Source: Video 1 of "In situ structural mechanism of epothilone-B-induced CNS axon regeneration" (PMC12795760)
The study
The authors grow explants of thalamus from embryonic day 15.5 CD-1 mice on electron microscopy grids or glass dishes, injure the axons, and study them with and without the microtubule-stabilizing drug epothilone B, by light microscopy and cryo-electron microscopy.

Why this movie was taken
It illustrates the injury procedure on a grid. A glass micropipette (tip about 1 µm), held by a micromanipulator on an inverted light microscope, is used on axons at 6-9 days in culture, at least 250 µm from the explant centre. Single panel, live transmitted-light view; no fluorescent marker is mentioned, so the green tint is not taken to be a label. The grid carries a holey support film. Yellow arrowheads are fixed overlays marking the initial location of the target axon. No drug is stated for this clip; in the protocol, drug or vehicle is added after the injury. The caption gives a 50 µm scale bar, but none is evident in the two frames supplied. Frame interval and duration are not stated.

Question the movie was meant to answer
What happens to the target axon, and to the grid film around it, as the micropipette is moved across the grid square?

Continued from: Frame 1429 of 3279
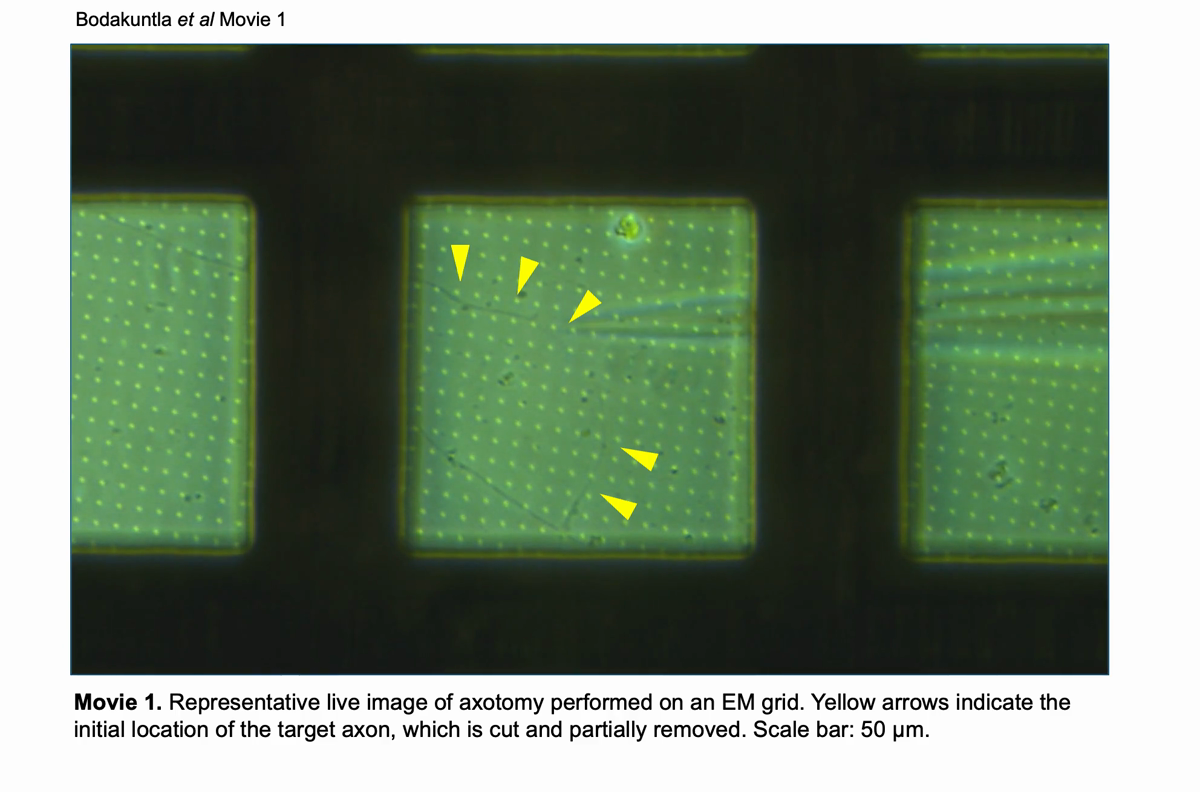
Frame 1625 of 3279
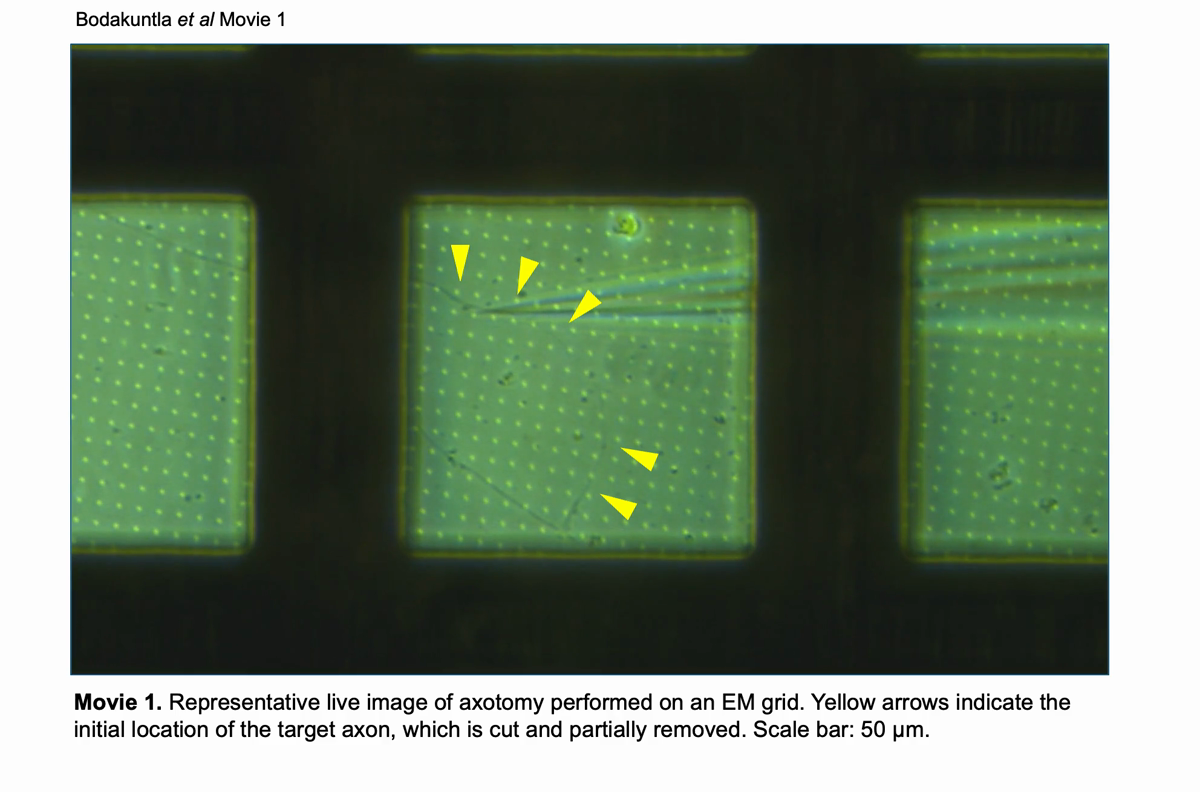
The cut axon's upper stump is probably being contacted again, farther back along its shaft, though no second break can be confirmed. After a brief pause, the micropipette advanced quickly past the third arrowhead and sharpened, so it was probably lowered back toward the film. It then crept slowly toward the first arrowhead, and the stump's visible shaft now meets its tip between the first two arrowheads.

The stump's former last stretch is no longer distinct, but the pipette lies almost along it, so that piece may be hidden, pushed aside or pressed against the film rather than removed. The shaft nearer the first arrowhead keeps its course without visible buckling. Its adhesions may be resisting the push, or the tip may be loading it only lightly.

The neighbouring neurite and hole lattice stay in place, so any contact force remains too small or too local to visibly deform the support.

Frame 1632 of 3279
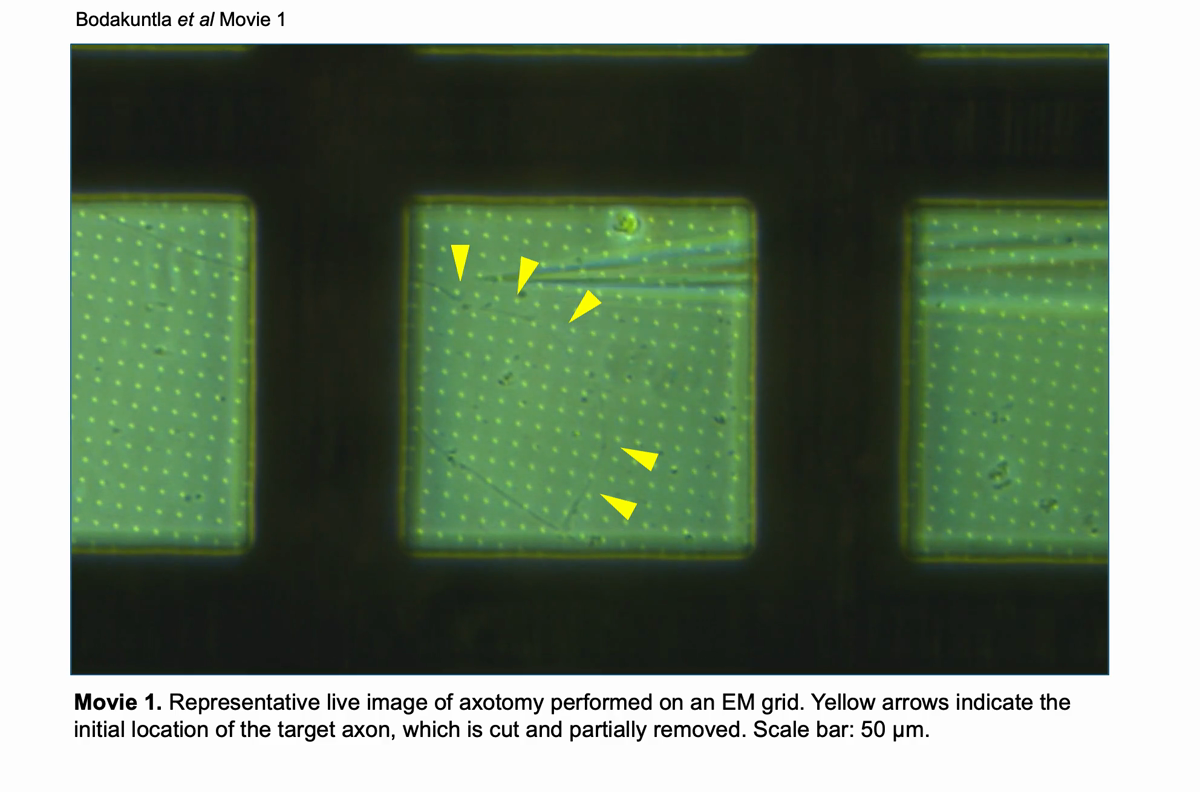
The target axon's upper stump has been pulled sharply out of line between the first two arrowheads, and may have broken there a second time. In these seven frames the micropipette swept sideways from the contact site, across the shaft's line and away from mid-square. The stump's former last stretch is distinct again, still ending short of the third arrowhead. It had therefore been hidden or pressed under the glass rather than removed, as the last note allowed.

A gap now separates that piece from the shaft near the first arrowhead, and both facing ends tilt toward the tip. Two explanations fit. The sweep may have cut the shaft and dragged each cut end aside, or it may have drawn the middle out into a bow too thin or too far out of focus to see. Either way, the film still holds the shaft on both sides, so only the stretch under the tip gave way, and the outer piece did not follow the glass.

The neighbouring neurite and hole lattice stay in place, so the film again survives a sweep without a visible tear.

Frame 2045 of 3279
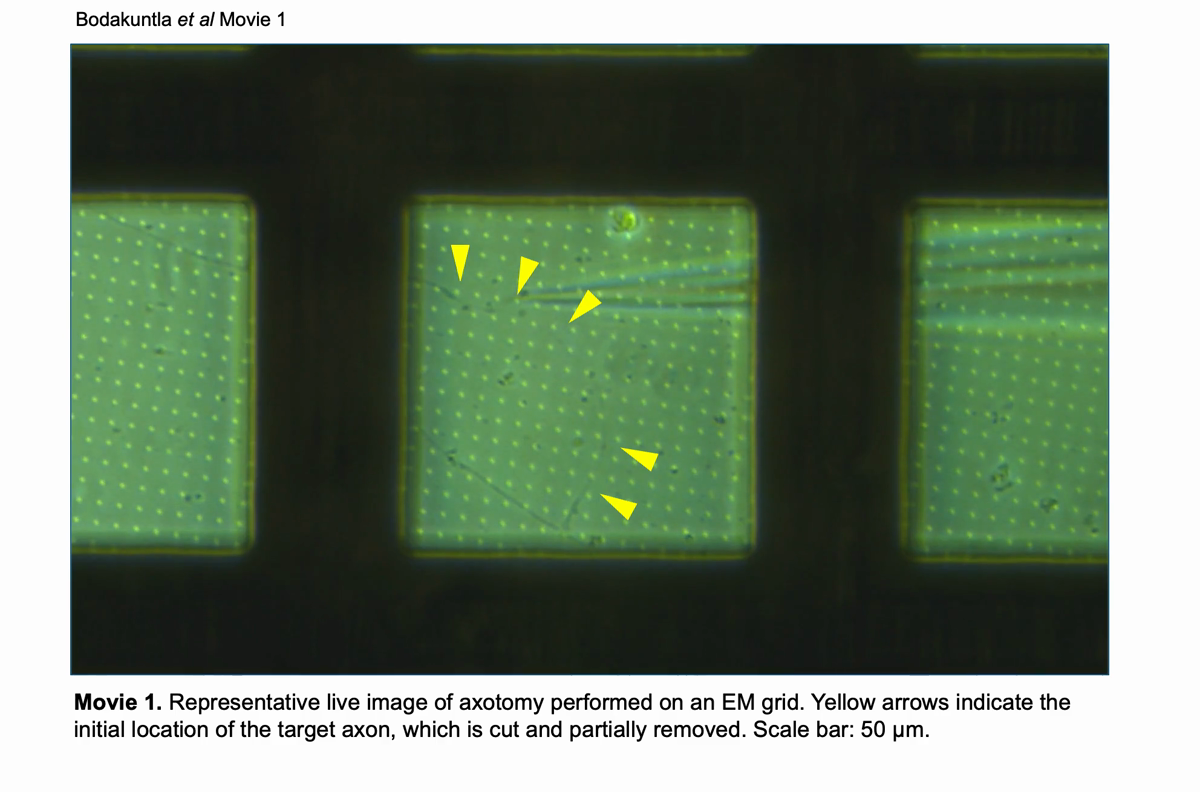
The target axon first recovered from the last sweep, then lost its outer shaft and began to swell where it remains attached. Soon after that sweep, the two facing ends swung back into line and the shaft again looked continuous past the second arrowhead. The sweep may therefore have bowed the axon elastically rather than cut it, although cut ends lying close together would look the same.

The micropipette then passed back and forth several times and came down on the shaft's free end. The outer shaft thinned, its end gathered into a round blob below the second arrowhead, and a further sweep left the blob and a few dark spots with no visible thread between them. Thinning into beads is what a membrane tube tends to do when its cytoskeleton fails or its membrane is put under tension, but direct tearing by the glass could also leave such pieces.

The shaft near the first arrowhead, which the tip did not visibly touch, became shorter and thicker once the outer thread parted. Its axoplasm is probably being drawn back behind the new break, the first swelling seen in this axon. In cultured rat cortical axons, retraction bulbs usually take 1 to 3 hours to form (PMC5779230), so this early thickening is more likely mechanical shortening than a mature bulb. The neighbouring neurite and hole lattice remain in place.

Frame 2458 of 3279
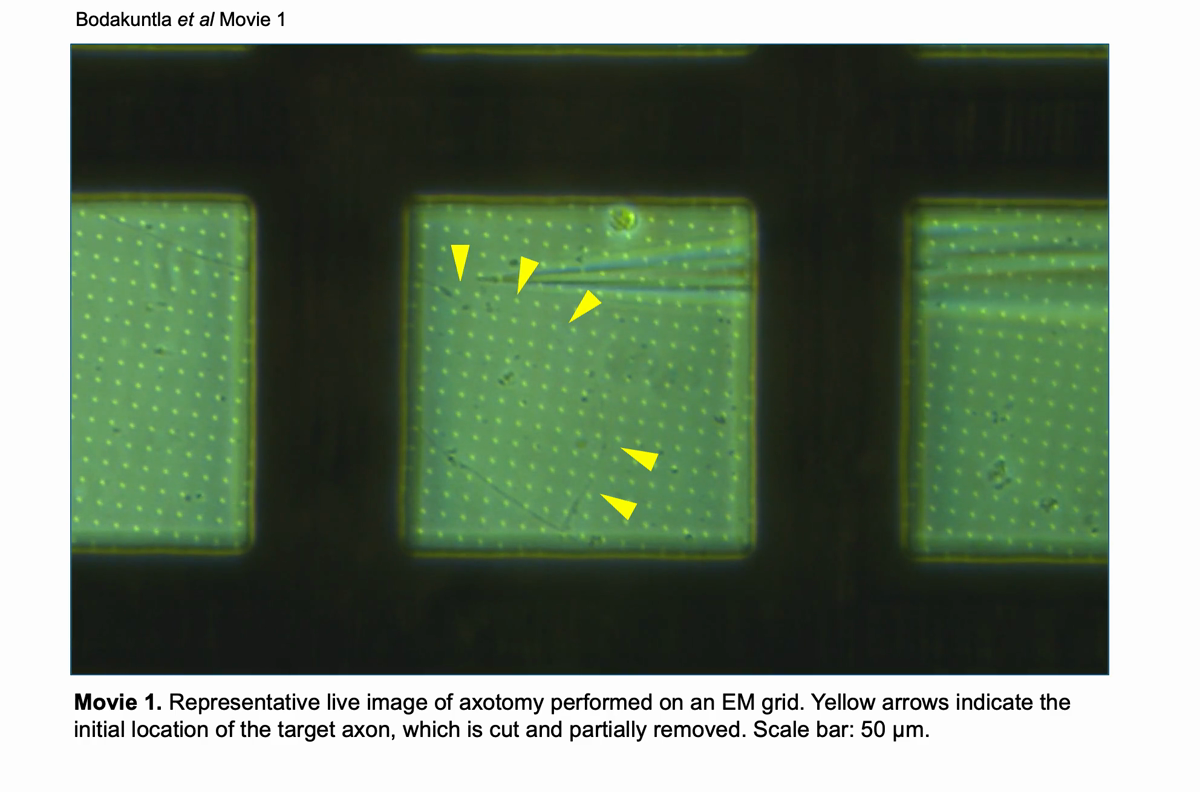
The target axon's surviving upper piece has drawn up into a compact swelling near the first arrowhead, joined by a thin neck to the axon entering from the edge of the square. Over this interval the swelling shortened from about one hole spacing to about three quarters of one, and kept its greater width, although the micropipette did not visibly press on it. Since it shortened while nothing was seen to push it, retained tension or contraction in the shaft probably pulled its cut end inward, piling up membrane and axoplasm. Whether the membrane has sealed cannot be judged.

The micropipette meanwhile made several more passes across the former path. The round blob below the second arrowhead disappeared, and only a small cluster of spots remains between the first two arrowheads. In one late sweep, spots lined up briefly between that cluster and the tip, as if residue stuck to the film were being drawn out, before the glass moved on. This part of the axon is therefore being cleared as fragments, not as one strand.

The neighbouring neurite, the target's lower stretch by the lowest arrowhead and the hole lattice also stay in place, so repeated passes have cleared part of one axon without visibly tearing the film.

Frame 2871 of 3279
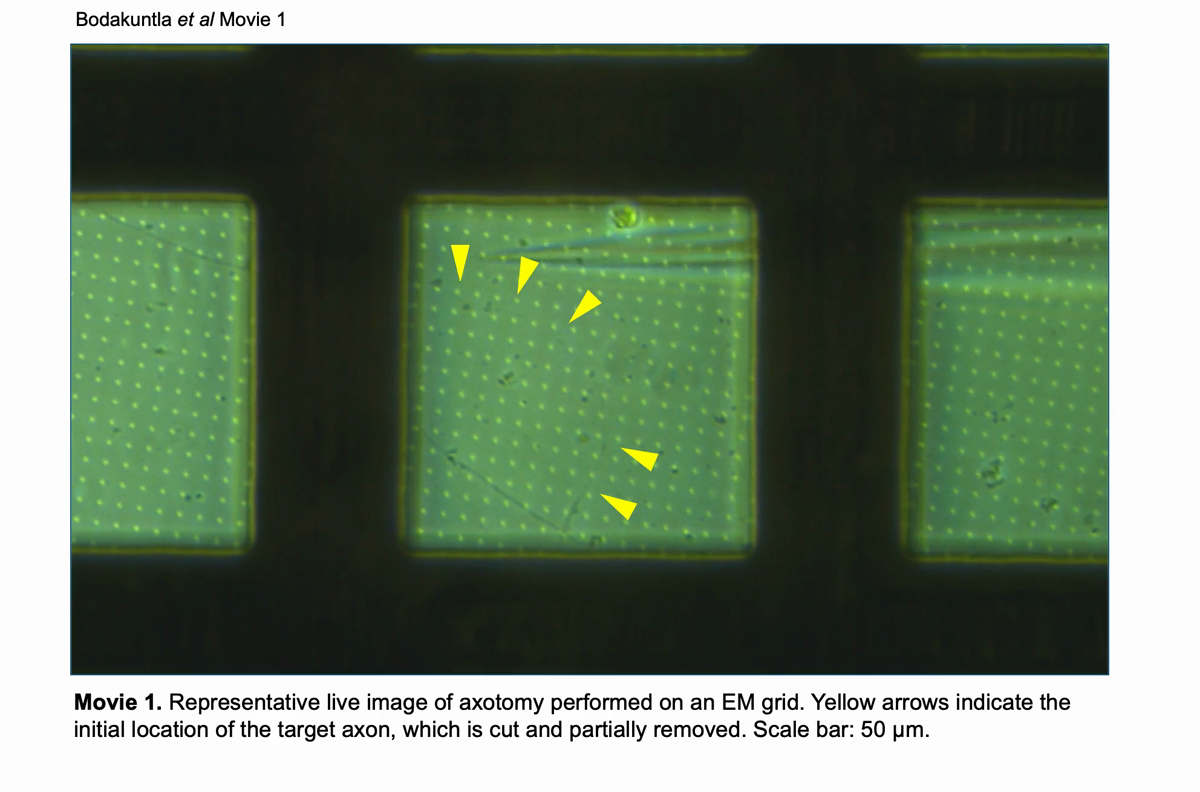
The target axon's swollen end has been pushed off its line and back toward the edge of the square, but it is still there. The micropipette reached in beneath the swelling, then swept across the axon's line and carried it along. The swelling rounded up further under this load and came to rest about two thirds of a hole spacing from where it had been, as a compact dark body close to where the axon enters the square.

The adhesions that had held it through the earlier passes therefore gave way once the tip loaded it directly. The thin neck behind the swelling is no longer distinct; the body tapers toward the edge, so it may still be tethered to the axon there, or it may be a detached lump stuck to the film. A stump whose contents have been bunched into a knob, rather than a shaft swept away, is the better reading of what remains.

Only a few spots mark the former path between the first and second arrowheads. The neighbouring neurite keeps its course, the fainter lower stretch of the target persists, and the film's holes remain regular with no visible tear. The axon's adhesions therefore seem to fail before the support does, and the damage stays local.

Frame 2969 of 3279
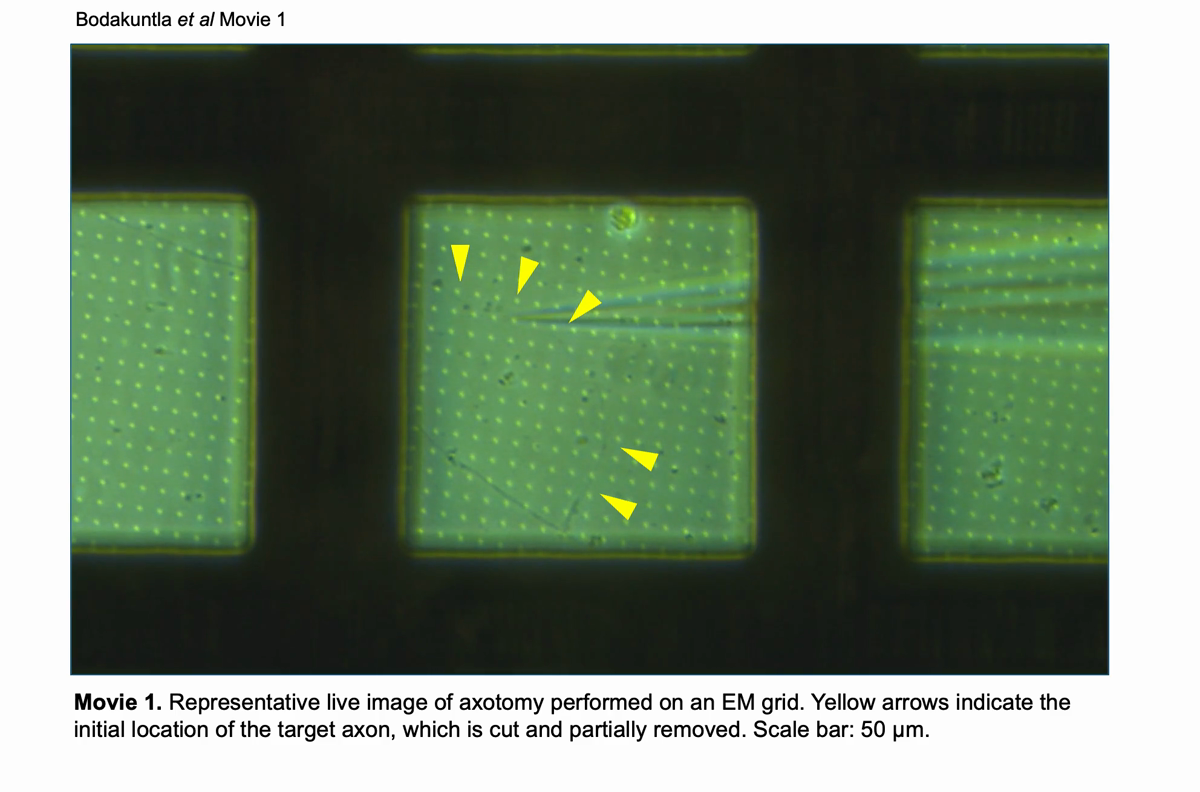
The target axon shows no further visible change. Its swollen end stays as a compact dark body where the axon enters the square, and it neither springs back along its old line nor moves farther toward the edge. Its remaining tension, if any, is therefore balanced where it lies.

The micropipette drifted steadily from beside the second arrowhead back across the shaft's former line, and its fine end now lies just below that arrowhead, over part of the old path. No strand reappeared on the uncovered part or bent ahead of the glass, although the tip may have been riding above the film. No piece visibly trails from it, so the lost outer shaft was probably broken up or carried away rather than left hanging, though a thin fragment could be missed.

A thin process in the adjoining square, across the grid bar from the first arrowhead, is roughly in line with the target and may be its continuation. It keeps its course, so no pull is seen to reach it. The neighbouring neurite, the target's lower stretch by the lowest arrowhead and the hole lattice also stay in place, so the damage remains local.

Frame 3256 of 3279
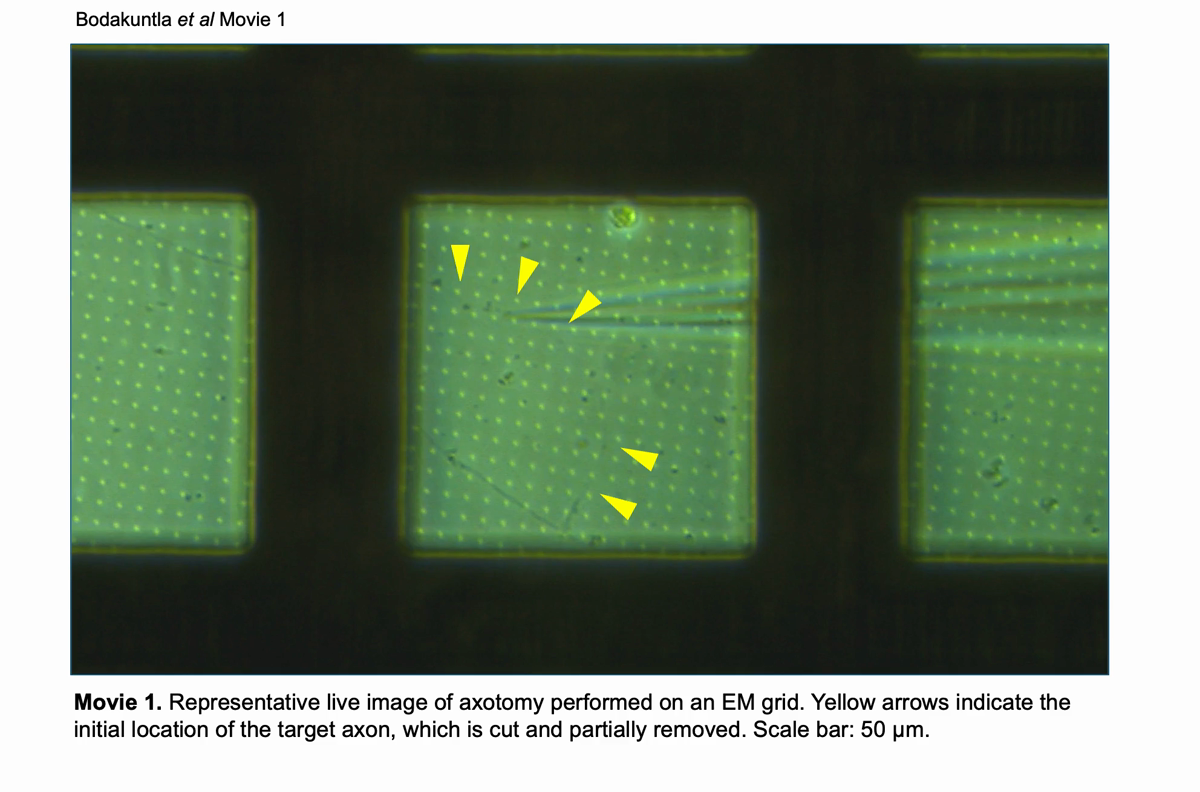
The target axon did not visibly change over this interval. With the micropipette almost still, its swollen end stays near the edge of the square, the few spots along the former path keep their places, and no strand springs back or regrows. The last hundred or so frames appear to repeat one held picture, so only the earlier part of this interval is evidence of stillness.

Fluid drag or motion blur from a moving tip is a poor explanation for the missing outer shaft, so its loss by breakage and detachment remains the best reading. The fine end of the glass still covers part of the former path below the second arrowhead and could hide a fragment there.

The fainter stretch of the target near the lower arrowheads is still visible. In other axons, a piece cut off from its cell body eventually fragments, but nothing of that kind is seen here, and this clip may be too short to show it. The neighbouring neurite shows no beading or breakup, and the process in the adjoining square keeps its course, so no delayed damage is seen spreading. The film's hole lattice also holds, with no visible tear. Calcium entry, resealing and microtubule loss in the surviving stump cannot be judged here.

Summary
An axon's microtubule core, membrane and actin-spectrin cortex resist force, while adhesions tie it to the film. This movie loads that system locally. Without a stated frame interval, times are frame numbers, and lengths are in film hole spacings. The target axon was continuous at frames 1-414. At 575 the micropipette pressed on it, with shaft still visible on both sides. By 582 a sideways sweep had probably severed it and dragged its upper end into a hook. The hook's end then slid back along its own line by about one spacing, mostly between 800 and 1280, and stopped. A second sweep at 1632 pulled the shaft out of line, but it lay straight again by about 1675. Later passes thinned the outer shaft into beads and broke it up between about 1920 and 1990. The piece near the first arrowhead then shortened and thickened into a swelling (2045-2458), which the tip pushed toward the square's edge by 2871, where it remained. The last hundred or so frames appear to be a held picture. Calcium entry, resealing and microtubule loss cannot be seen here.

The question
The movie answers this largely. The upper target axon was cut near the pipette, drew back a little, and its outer shaft was then cleared piecemeal, leaving a swollen stump close to where the axon enters the square. The pair 575-582 best supports the cut, 582-1359 the retraction, and 1921-2458 the breakup and swelling; the exact moment of severing is not resolved. The 1632 sweep may have bowed the shaft rather than cut it. The lower axon, toward the lower two arrowheads, is fainter but stays in place throughout, which fits the caption's "cut and partially removed". Where the fragments went is unclear. The film answer is clearer: its hole lattice stays regular from 1 to 3256, without a visible tear, though nanometre-scale damage would be missed.

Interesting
First, the cut end retracted slowly and only after a delay, along its own bent track, then stopped about one hole spacing back. Its smooth slide while the pipette came and went favours a pull from within the axon, either elastic recoil slowed by adhesions or actomyosin contraction. I am fairly confident of the slide, less of the cause. Cutting axons on substrates of graded adhesiveness, with or without myosin inhibition, would test it.

Second, the surviving piece swelled as it shortened, after the outer shaft parted and before the tip touched it. Retraction bulbs in cultured rat cortical axons usually take 1 to 3 hours to form (PMC5779230), so this is probably mechanical bunching of membrane and axoplasm, possibly the start of a bulb. Longer recording with membrane and tubulin labels, with and without epothilone B, would separate these.

Third, a rounded body near the square's edge shifted gradually toward the grid bar, by about half a hole spacing between frames 1 and 3256, and its internal texture turned, while the nearby holes stayed put. It could be a loosely attached cell or debris rolled by flow, or a cell pulled by an unseen process. The shift is fairly clear, but its cause and identity are not. A viability or membrane dye, with no-pipette controls, would help.

